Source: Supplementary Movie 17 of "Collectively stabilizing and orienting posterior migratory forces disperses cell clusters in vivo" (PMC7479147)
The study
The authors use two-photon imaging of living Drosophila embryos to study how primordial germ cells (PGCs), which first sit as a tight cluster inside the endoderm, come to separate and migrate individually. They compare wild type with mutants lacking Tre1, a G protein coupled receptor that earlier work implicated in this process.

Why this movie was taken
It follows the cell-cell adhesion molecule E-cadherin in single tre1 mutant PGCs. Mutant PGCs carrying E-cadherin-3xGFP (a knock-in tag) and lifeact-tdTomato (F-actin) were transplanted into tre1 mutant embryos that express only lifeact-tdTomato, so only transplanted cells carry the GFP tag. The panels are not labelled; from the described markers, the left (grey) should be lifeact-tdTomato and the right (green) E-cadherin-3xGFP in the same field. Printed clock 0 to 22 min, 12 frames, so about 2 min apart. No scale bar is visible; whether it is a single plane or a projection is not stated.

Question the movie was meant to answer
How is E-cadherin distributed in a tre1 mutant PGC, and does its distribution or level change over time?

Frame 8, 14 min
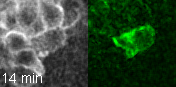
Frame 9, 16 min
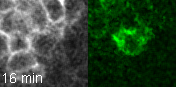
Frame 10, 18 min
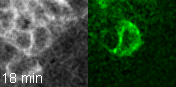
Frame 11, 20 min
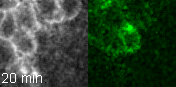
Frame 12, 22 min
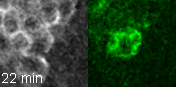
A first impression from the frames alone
E-cadherin accumulates on a surface with no visible PGC partner. Frames: at 18 min a strong arc lies along the outer and lower sides, and at 22 min the outer arc is among the brightest stretches, with no F-actin-rich PGC beside it. Inference: without Tre1, free-surface E-cadherin may not be cleared, or it may bind untagged E-cadherin on endodermal cells that are dim with lifeact. The second option would mean the mutant adheres both to the cluster and to the gut. The outward side was weak from 10 to 12 min, so this changed during the movie.

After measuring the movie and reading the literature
Adhesion protein evens out on mutant germ cell
In the one filmed fly germ cell lacking Tre1, E-cadherin on the side facing away from the other germ cells was weak while it was gathered at the opposite end, then rose to about the level at germ-cell contacts as that one-sided pattern faded.

Germ cells lacking Tre1 stay clumped in the gut. Here one mutant germ cell carries tagged E-cadherin among untagged mutant neighbours. The first reader saw E-cadherin build up on its outward face, where no other germ cell is visible, and suggested that the mutant fails to clear it or adheres to the gut.

First, what cannot be tested. This is one tre1 cell in one movie, with no second tre1 E-cadherin movie, no gut membrane marker and no full Z stack. Cause is therefore inferred.

The change is real in this cell. The outward face had 0.30 of the contact intensity at 12 min and 0.88, 0.96 and 0.90 at 18, 20 and 22 min. It exceeded the contacts in none of these three frames, and it had already stood at 0.48-0.77 at 0-4 min. The unusual phase is the weak face at 8-12 min; the late state is near parity. No second germ cell lies outside in the plane. Some evidence cuts the other way: the whole-movie trend is not significant, the 20 min parity owes something to dim contacts, the rim is still uneven, and the interior also brightens at 22 min, so focus or oblique membrane contributes there.

The extra test measured E-cadherin polarity around the whole rim. It peaked at 0.35 at 12 min, then fell to 0.07-0.17 at 18-22 min. During outward movement E-cadherin was at the rear in 5 of 5 steps. I had also considered that the cell reversed and the outer side became a new rear. This came out against: the polarity never pointed outward late, and during two inward steps E-cadherin lay ahead. So I keep only that polarity faded.

The authors mark the 12 min rear enrichment in Fig. 6b and call it transient. Their Fig. 8 draws E-cadherin all round tre1 cells. Fading of transient polarity to that state is the simplest account.

Failure of clearance lacks support: one wild-type cell with the same tag also has a bright rim all round, although labelled tissue is near it, especially later, and the paper reports retention in both genotypes. Gut adhesion is plausible, since a 2026 paper measures E-cadherin at wild-type germ cell-gut junctions, but it is untested here.

What is left as new is the timing of the outer face in one cell. The 22 min image is already printed, uncommented, in Fig. 6b; Fig. 6c averages it away. Supplementary Fig. 6 could not be opened. I score it as real, ordinary and largely known.

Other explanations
(1) Focal plane, oblique or folded membrane as the main cause, about 15%. For: single Z plane, 2 min steps, dim 20 min frame, interior brighter at 22 min. Against: contacts about equal at 12, 18 and 22 min (158, 146, 164); at 18 min the interior is not brighter (61, against 67 and 66 at 14-16 min); arc width about 5 px in most frames. (2) Binding to untagged E-cadherin on dim endoderm as the cause of the rise, about 13%; may coexist with the best explanation. For: the source says E-cadherin links PGCs to somatic cells; a 2026 paper measures it at germ cell-epithelium junctions in WT. Against: nothing direct; host E-cadherin and endodermal membranes are unmarked, so untested. (3) Mutant-specific failure to clear free-surface E-cadherin, about 5%. Against: the 1 WT cell has a bright rim all round, weakest/strongest sector 0.54-0.77 in frames 1-4, and the paper reports retention in both genotypes. Limits: one WT cell, and it is not free of labelled surroundings: F-actin 3-9 px outside is 80-133 in frames 1-7 and 146-228 later, against 40-63 far away. (4) Hidden PGC above or below the plane on the outer side, about 2%: none in plane.

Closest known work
Nearest opened: PMC7479147 (source), same cell: transient rear enrichment, surface retention in both genotypes, uniform E-cadherin drawn in tre1. Left as new: only the timing of the outer side in this one cell (0.30 at 12 min to 0.88-0.96 at 18-22 min). PMC13273321 (opened in part): E-cadherin at WT germ cell-gut epithelium junctions, similar to lateral epithelial junctions, with transient foci; same candidate partner, but WT cells and during transmigration. PMC2557050 (Kunwar 2008) and PMC3712085 (DeGennaro 2011): tried, could not be opened; known through citing papers. PMC7588466: abstract only, zebrafish PGCs.

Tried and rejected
Threshold outline with angular sectors: merged haze with the donor in frames 9-12, so replaced by hand tracing. GFP-threshold centroid: depends on where GFP is bright, so replaced by the geometric centroid of hand outlines. Reversal of polarity: came out against. Outer F-actin against outer GFP across frames: no relation (rho -0.10, p=0.76). Monotonic ratio trend: not significant. WT outlines are automatic and tre1 hand-traced, so genotypes are not compared quantitatively.

